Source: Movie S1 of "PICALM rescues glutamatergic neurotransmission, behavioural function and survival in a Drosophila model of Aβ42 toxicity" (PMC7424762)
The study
The authors express human Aβ42 in Drosophila neurons, with or without extra lap, and test survival, climbing, synaptic proteins and glutamate release. PICALM is a gene linked to Alzheimer's disease risk.

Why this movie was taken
It is part of the live imaging of extracellular glutamate. Intact second-instar (L2) larvae were held still by gentle squeezing under a cover glass in halocarbon oil. The D42-Gal4 driver expresses iGluSnFR in motor neurons (green, brighter when extracellular glutamate rises). A single confocal plane of the ventral nerve cord is filmed at 0.92 frame/s (about 1.1 s apart). There is one panel, with no printed clock, label or scale bar. The movie has no descriptive caption; from the order in the text it is probably the reporter-only control, without Aβ42 or extra lap, but this is not stated outright. The first frame looks smeared, probably by video compression.

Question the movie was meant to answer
Does the extracellular glutamate signal in the ventral nerve cord change over time without stimulation, and if so, where and how?

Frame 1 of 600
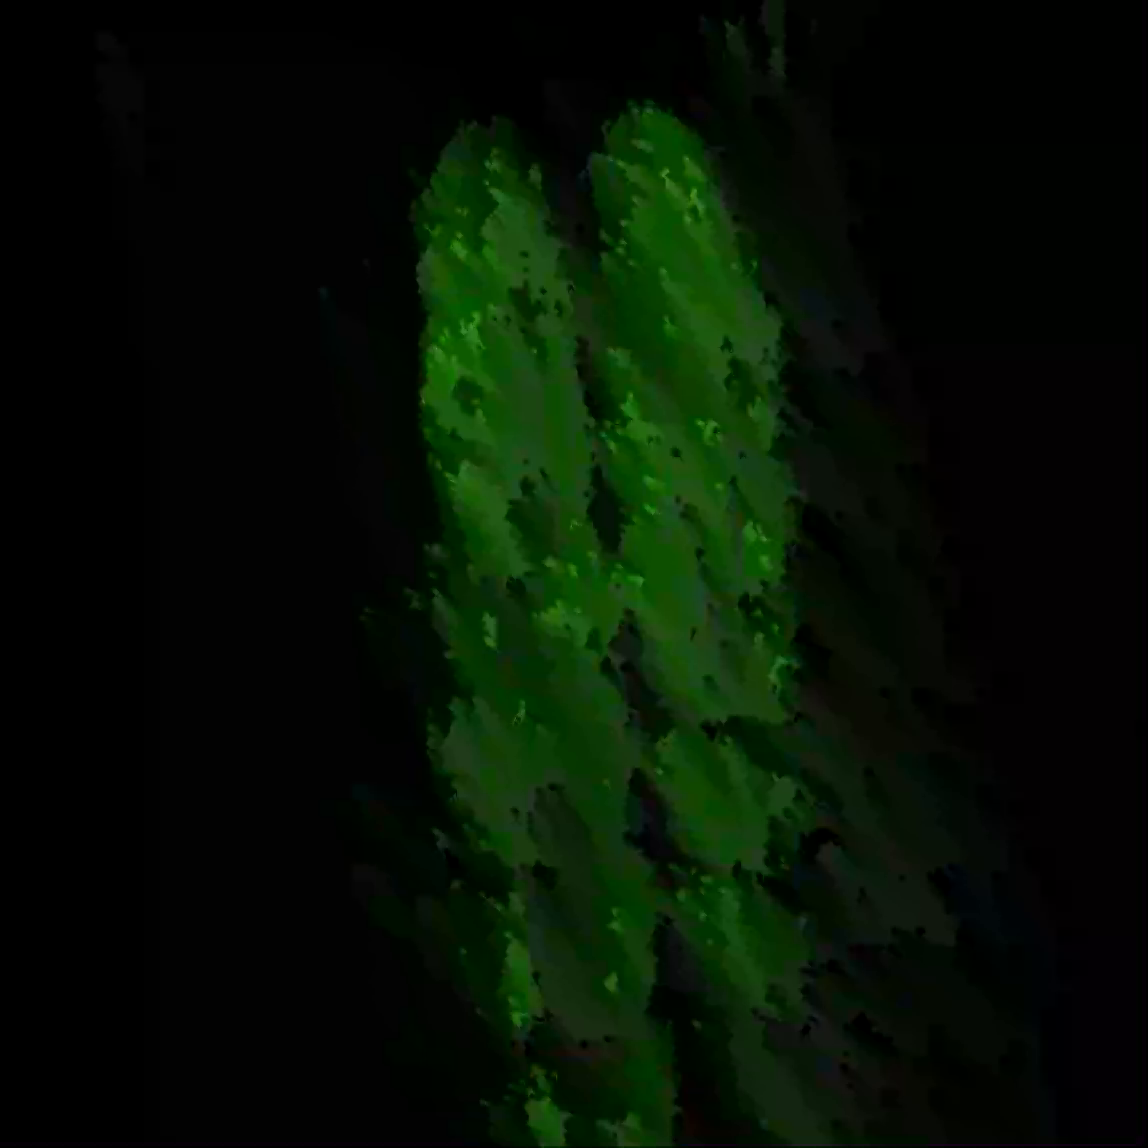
The system is the ventral nerve cord of an intact second-instar larva, where interneuron circuits drive the segmentally repeated motor neurons that move the body wall. Fly motor neurons release glutamate onto muscle, but their dendrites lie in the neuropil of the cord, where most fast excitation is cholinergic. Glutamate there comes largely from interneurons and often inhibits through glutamate-gated chloride channels, while glial transporters such as Eaat1 clear it. D42-Gal4 puts iGluSnFR on the surface of motor neurons, so the sensor reports glutamate reaching their membranes rather than their own firing. In other larval preparations, motor circuits generate spontaneous waves from segment to segment, so the experiment asks whether glutamate also rises and falls without stimulation, and whether it does so locally or along the cord.

At the start, sensor-bearing neurites fill two long columns, probably the left and right neuropil, separated by a dark midline. Both sides have a similar moderate signal, with no segment standing out as a clear glutamate surge. The patchiness could reflect sensor density or resting glutamate, and compression smearing makes its fine detail unreliable. This frame therefore gives only a provisional baseline; activity and the cord's head-to-tail direction remain undetermined.

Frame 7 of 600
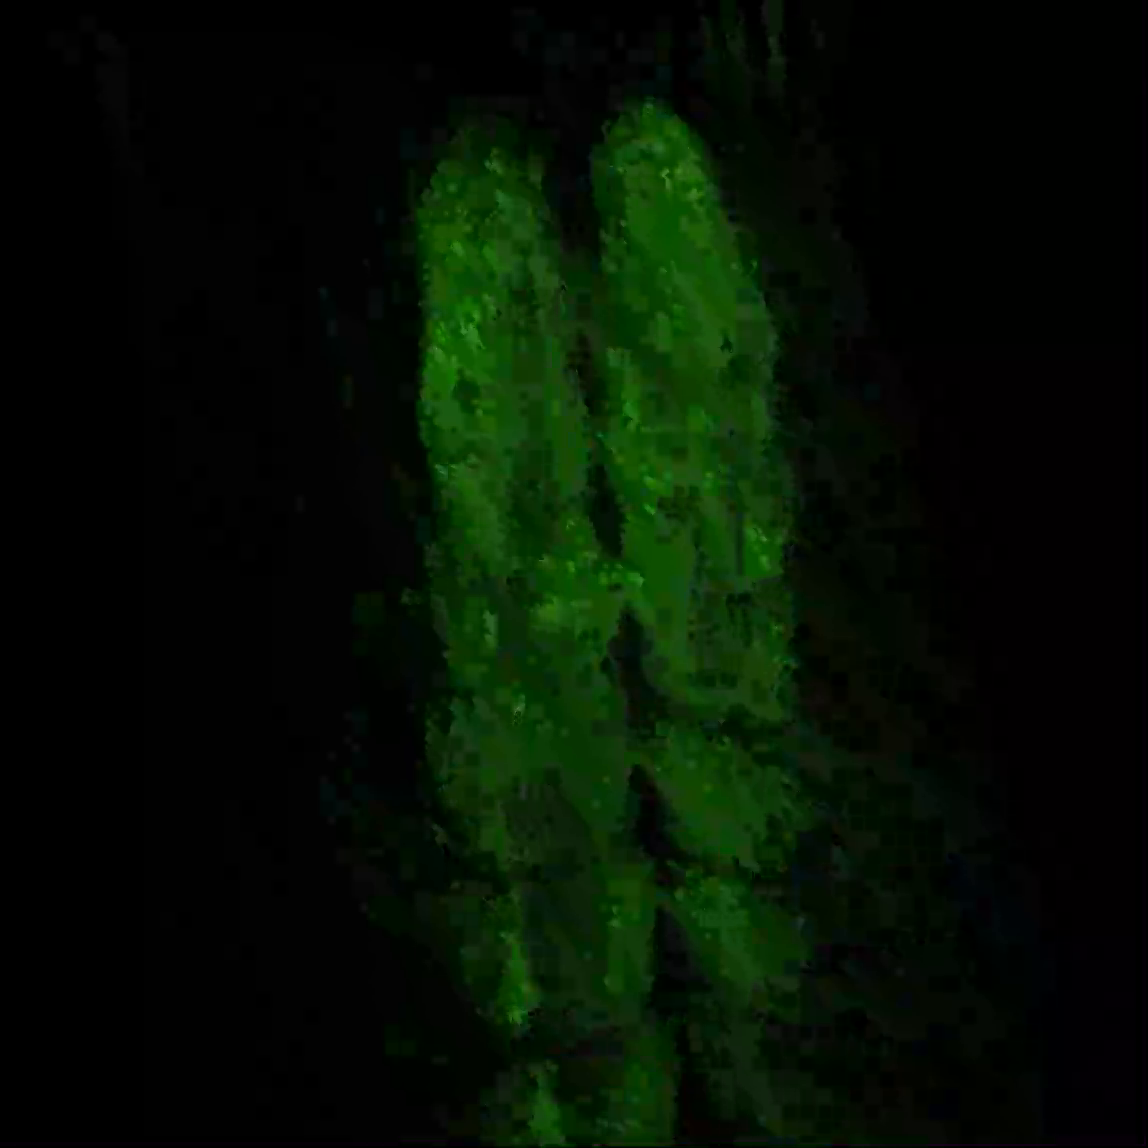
The cord appears to remain at rest over these 6.5 s: no segment's motor-neuron membranes report a glutamate rise, and no front of signal travels along either neuropil. The slight overall dimming and the gain in fine texture come in as blocks while the smeared opening image is refreshed, so I would not read them as glutamate being cleared. A population event lasting seconds should have been sampled several times. Single-synapse release could still be missed, because iGluSnFR typically responds and recovers in well under a second.

The bright specks along the neurites are largely carried over from the smeared opening image, so they are probably compression and show neither release sites nor dense sensor-bearing membrane. The dark midline is now seen to be broken by labelled bridges, probably motor-neuron dendrites crossing between the two sides, and the neuropil is notched into lobes that may reflect segments. This quiet stretch is a better baseline than the first frame, but a coarse one.

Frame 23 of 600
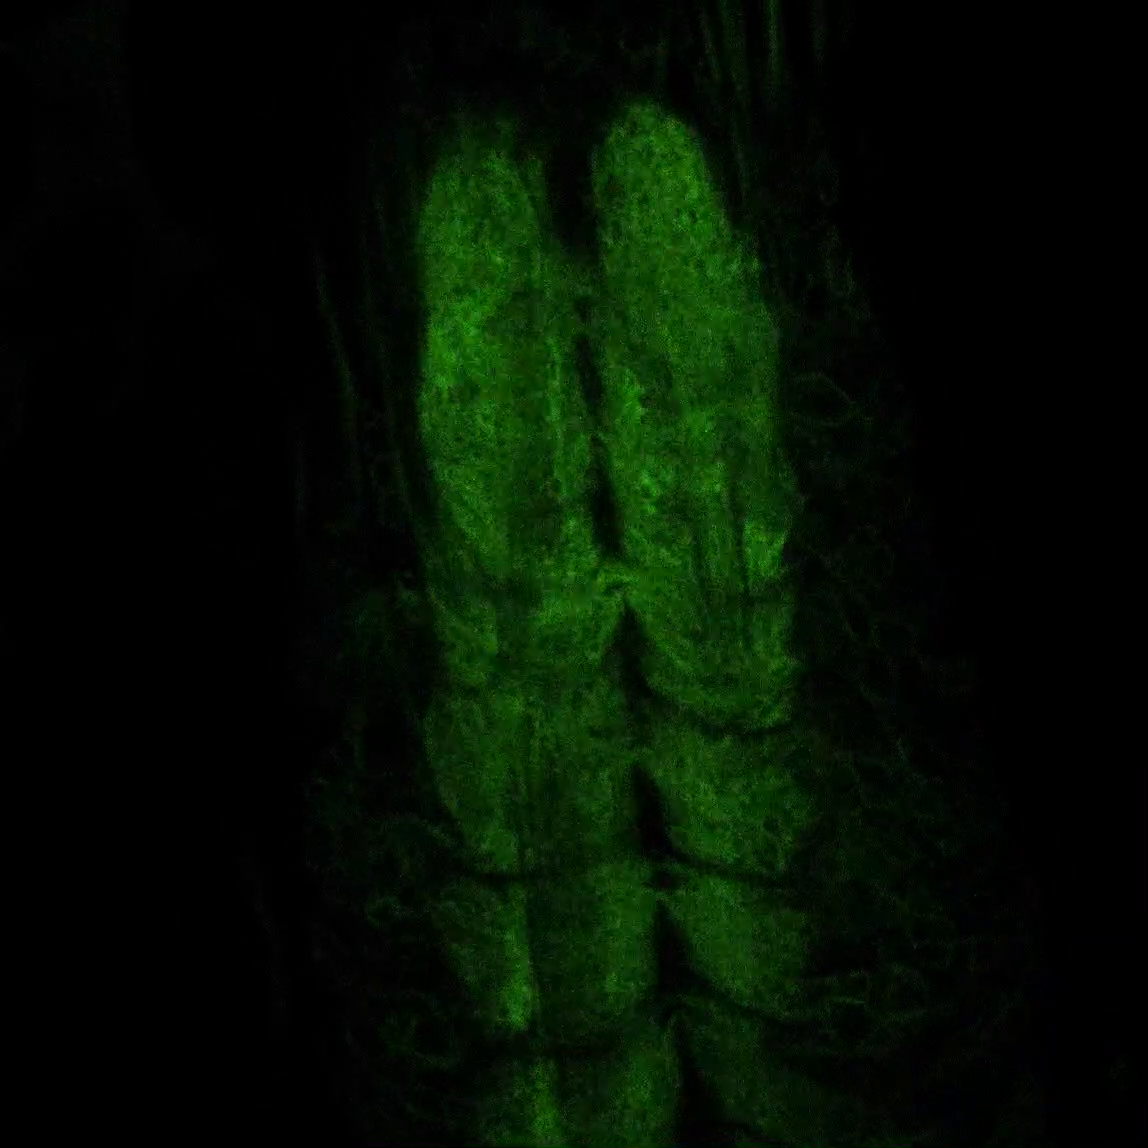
The motor-neuron membranes stay at rest for most of these 17 s or so, then may begin to report glutamate. In the last two seconds both sides of the rounded end brighten faintly, by about 1-2%, while the segments beyond the midline arch do not. This is only just above the flicker between neighbouring frames, so I treat it as a possible onset. Until then no segment rises and falls and no front travels along the cord, so transporters presumably keep pace with release, though release at single synapses would escape this sampling.

The anatomy also emerges as the compressed image sharpens. Fine neurite texture fills the neuropil, and steadier bright patches at its edges probably mark denser sensor-bearing arbors. Dark transverse clefts, perhaps glia or tracheae lacking the sensor, divide the lobed neuropil, and faint rings beside it look like the membranes of cell bodies in the cortex. Thin fibres flank the rounded, more compact end of the cord. If they are segmental nerves heading backward, that end is posterior, but this is provisional.

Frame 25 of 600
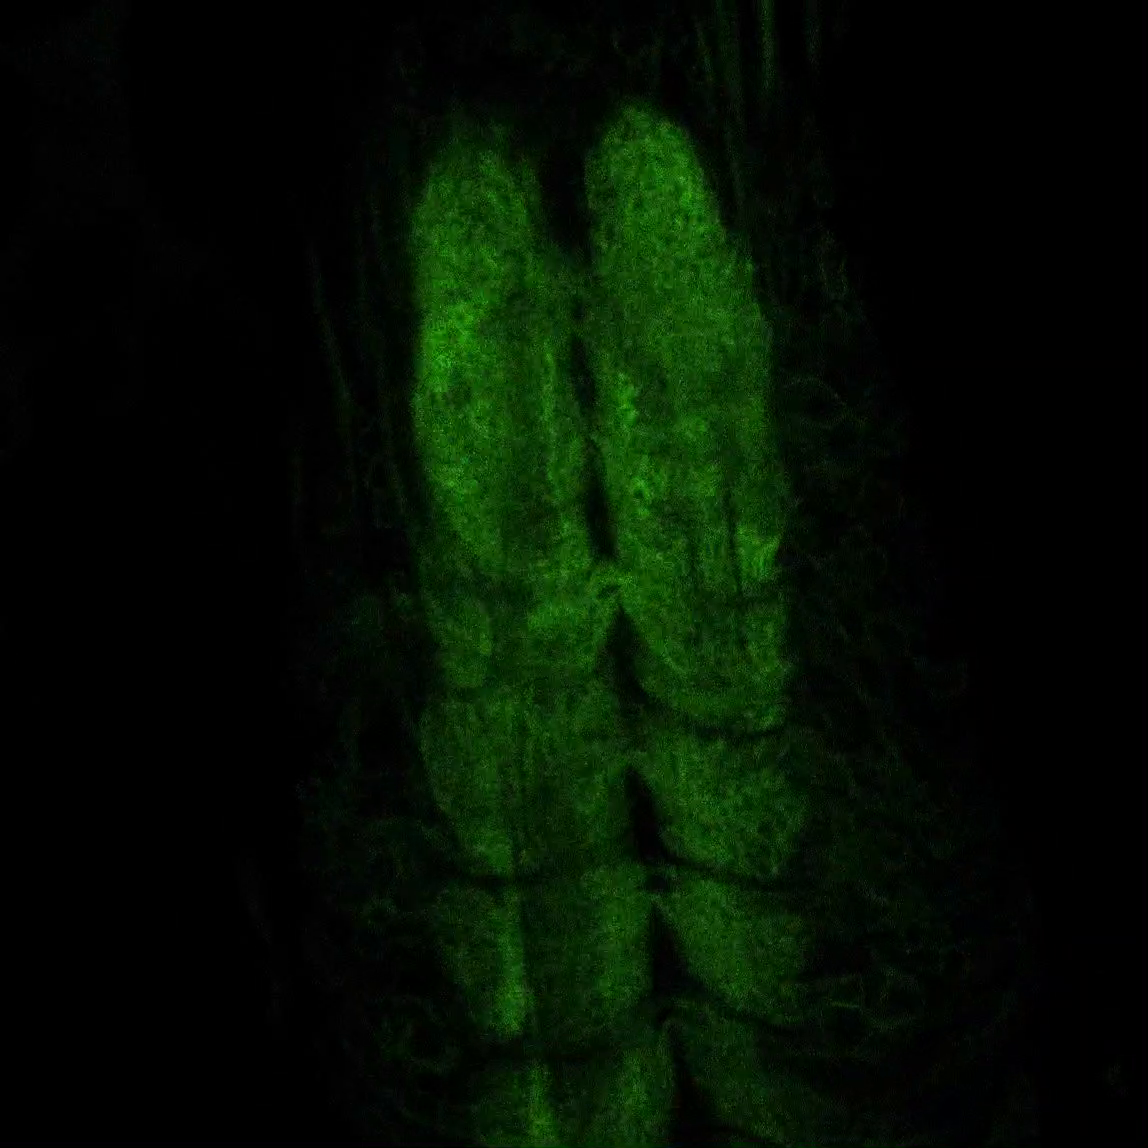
The motor-neuron membranes at the rounded, probably posterior, end report a glutamate rise over these 2 s, and the cord jumps at the same time. Both sides of that end brighten together by about 2.5-6.5%, most strongly in patches at the lateral edges, in strips beside the midline and near the tip, while the neuropil just beyond the midline arch hardly changes. The rise was already faintly under way before the cord shifted, and it remains when the tissue is brought back into register, so it probably is release from circuits that recruit left and right together rather than motion alone. A small depth change could still add to it.

The whole cord and the cortex beside it shift sideways together by about 3% of one neuropil's width, with a smaller shift away from the rounded end, so the tissue is carried bodily rather than tilted. Contracting body-wall muscle would do this, and the order, glutamate first and movement about a second later, suits a motor burst, although the muscles are out of view. One lateral neuropil at the far edge of the field brightens only once the tissue moves, so there new membrane entering the focal plane is the likelier cause.

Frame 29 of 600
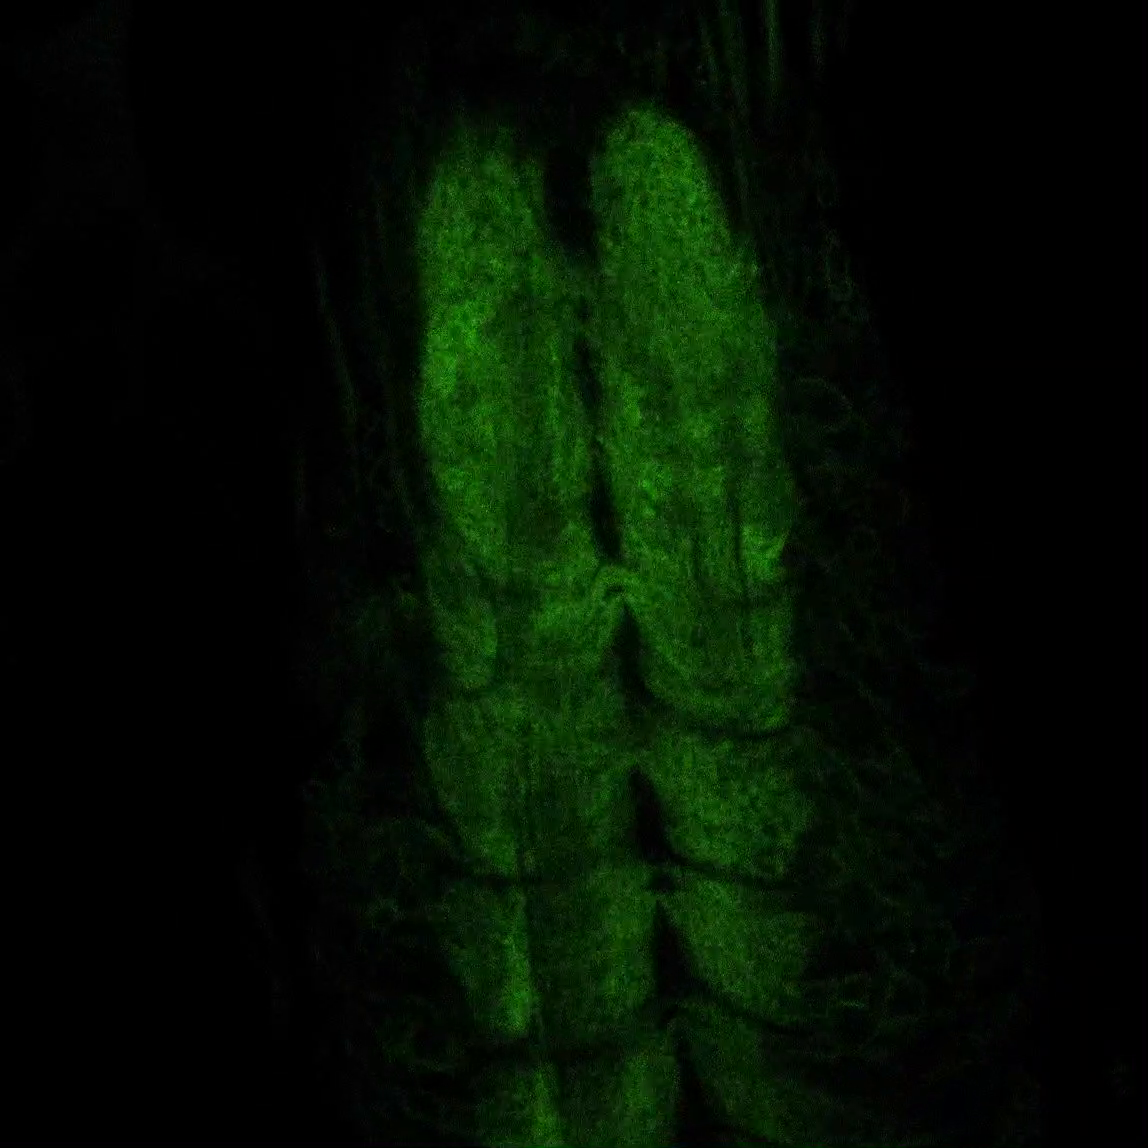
The glutamate rise at the rounded, probably posterior, end fades over these 4 s or so, and the cord swings back toward where it began. The lateral patches and the strips beside the midline lose their extra brightness on both sides in step, returning close to baseline, as expected if release stops and glial uptake clears the transmitter. No comparable rise appears in the next segments beyond the arch, so this was a local burst that did not become a wave along the cord. In the isolated larval cord, posterior segments also sometimes activate synchronously without a wave following (PMC4637366).

The rounded end and the far segments recoil together by nearly the same distance, which fits a brief muscle contraction that relaxes better than slow settling under the cover glass. The bright patch at one far edge of the field fades as the tissue returns, again suggesting membrane that moved in and out of the focal plane. The lateral edge patch near the arch keeps its place, and a labelled midline bridge, probably commissural dendrites, resolves into a clearer arch.

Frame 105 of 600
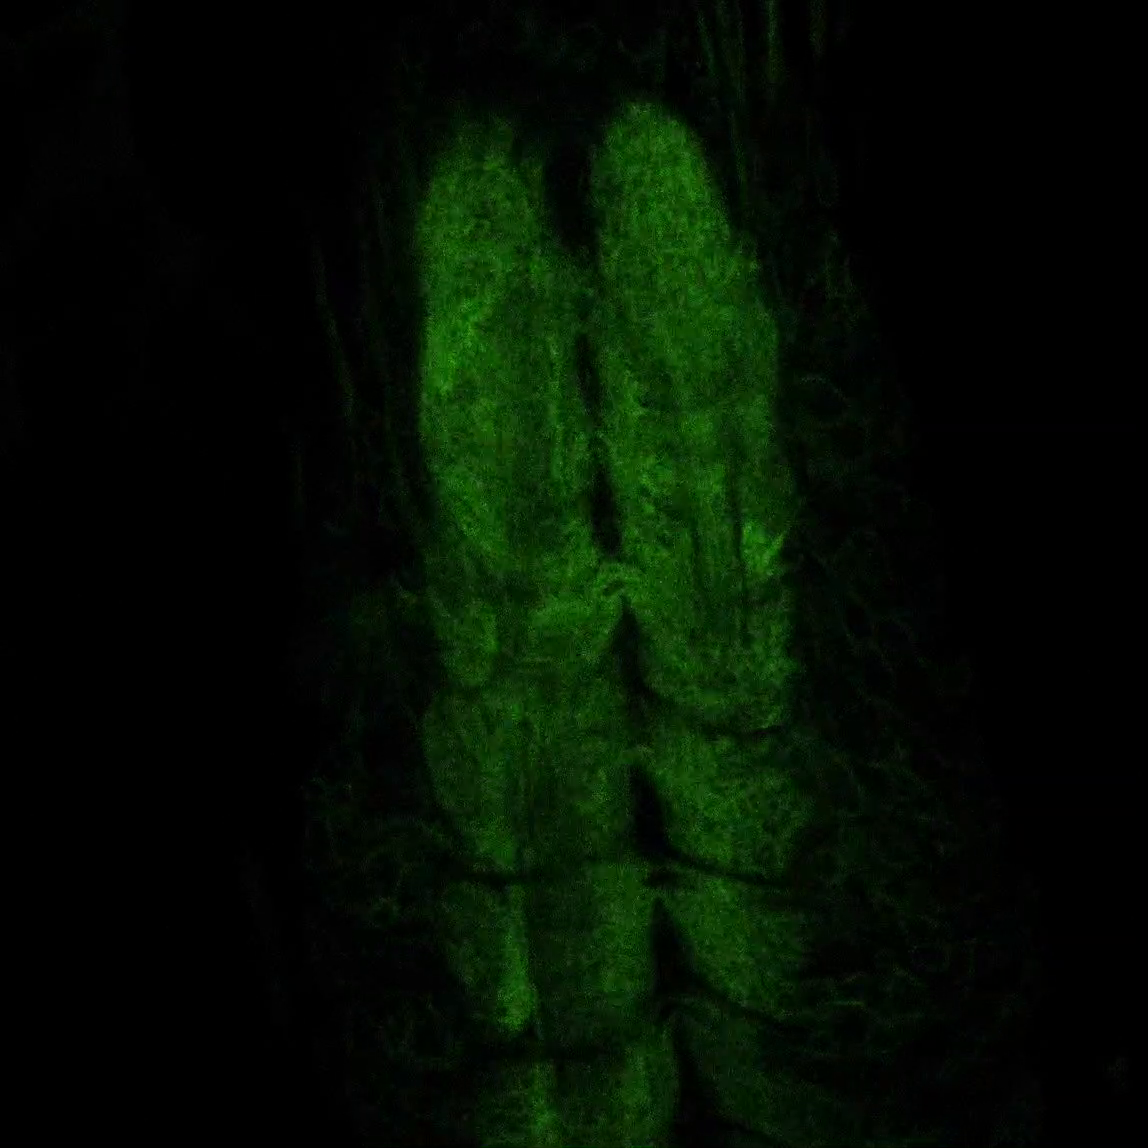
The motor-neuron membranes report no glutamate event over these 83 s or so: once the burst at the rounded end has gone, no segment or side of the neuropil brightens again, and nothing advances along the cord. A population rise of a few per cent lasting more than a second or two would have shown at this frame rate, so the circuits seem to have a long quiet period in which resting release and uptake are roughly balanced. Release at single synapses would still be missed.

The cord first overshoots its starting position slightly, then drifts back over about 20 s and stays nearly still, with the midline clefts and labelled arch holding their places. That fits elastic recoil and settling after a body movement that has ended. The lateral edge patch near the arch persists, as expected of dense dendrite. The neuropil becomes slightly dimmer on both sides without any segmental pattern, so bleaching or a small depth change could account for this as easily as lower resting glutamate.

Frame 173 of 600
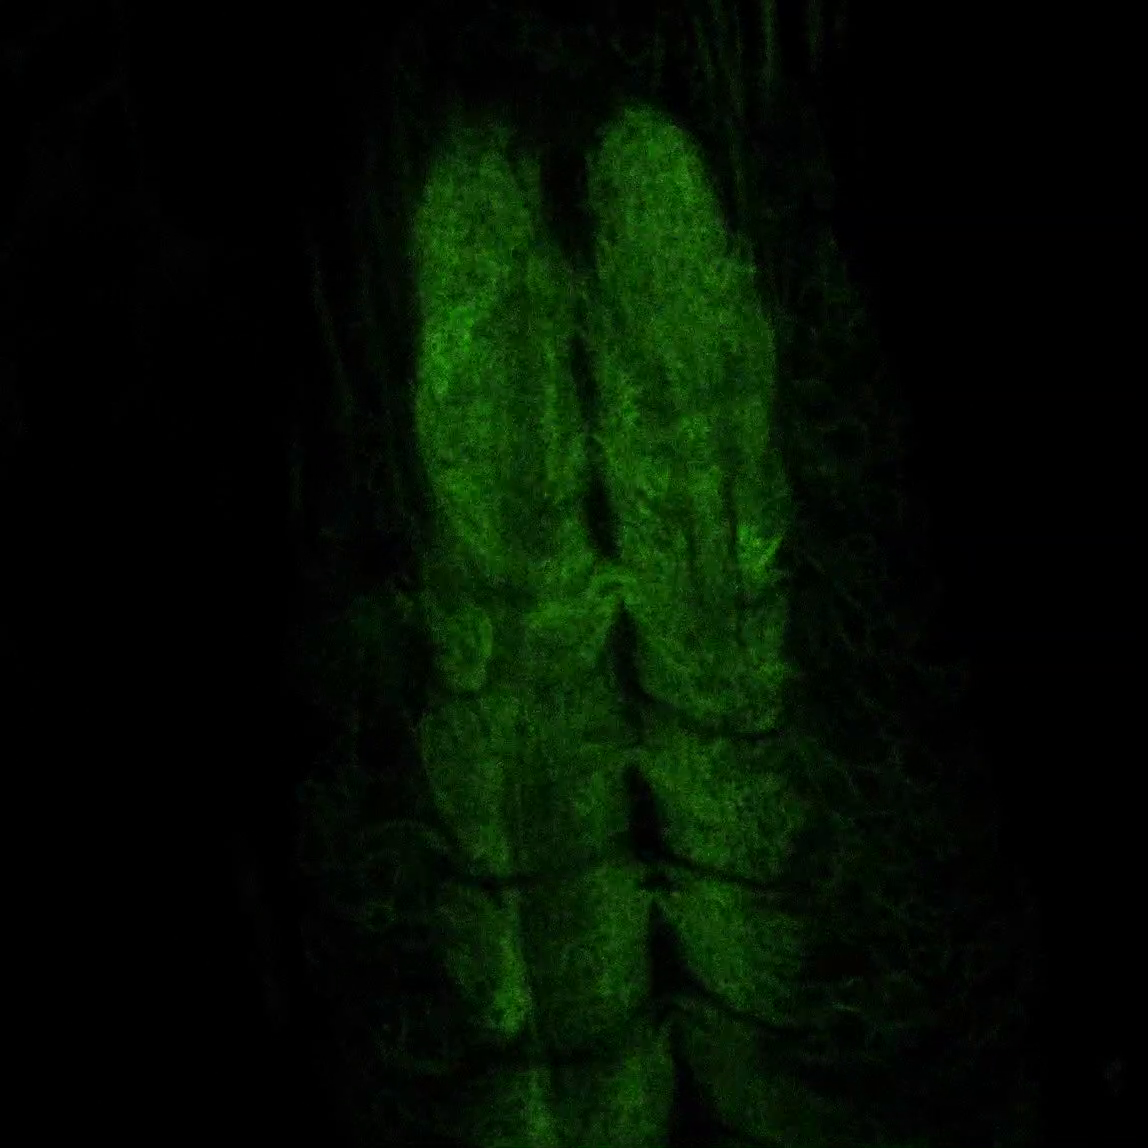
The motor-neuron membranes stay quiet for most of these 74 s or so, then report a second, weaker glutamate rise at the rounded, probably posterior, end in the last 4 s. One lateral edge brightens first, by about 3%, reaching its peak within about a second. The strips beside the midline and the opposite side follow by about 2%, and the neuropil beyond the arch changes little. The same arbors took part in the first burst, about 160 s earlier, so the same left and right posterior circuits probably fired again, less strongly.

The cord swings sideways in the same direction as before, by a little over 1% of a neuropil's width, and is still displaced at the end. The brightening is already near its peak when the movement has barely begun, which suits a motor burst followed by muscle pull better than a purely optical effect, though a small depth change may contribute. Before this the cord was nearly still, with the lateral arbor patch and midline arch persisting. The slight overall dimming has no segmental pattern and could be bleaching.

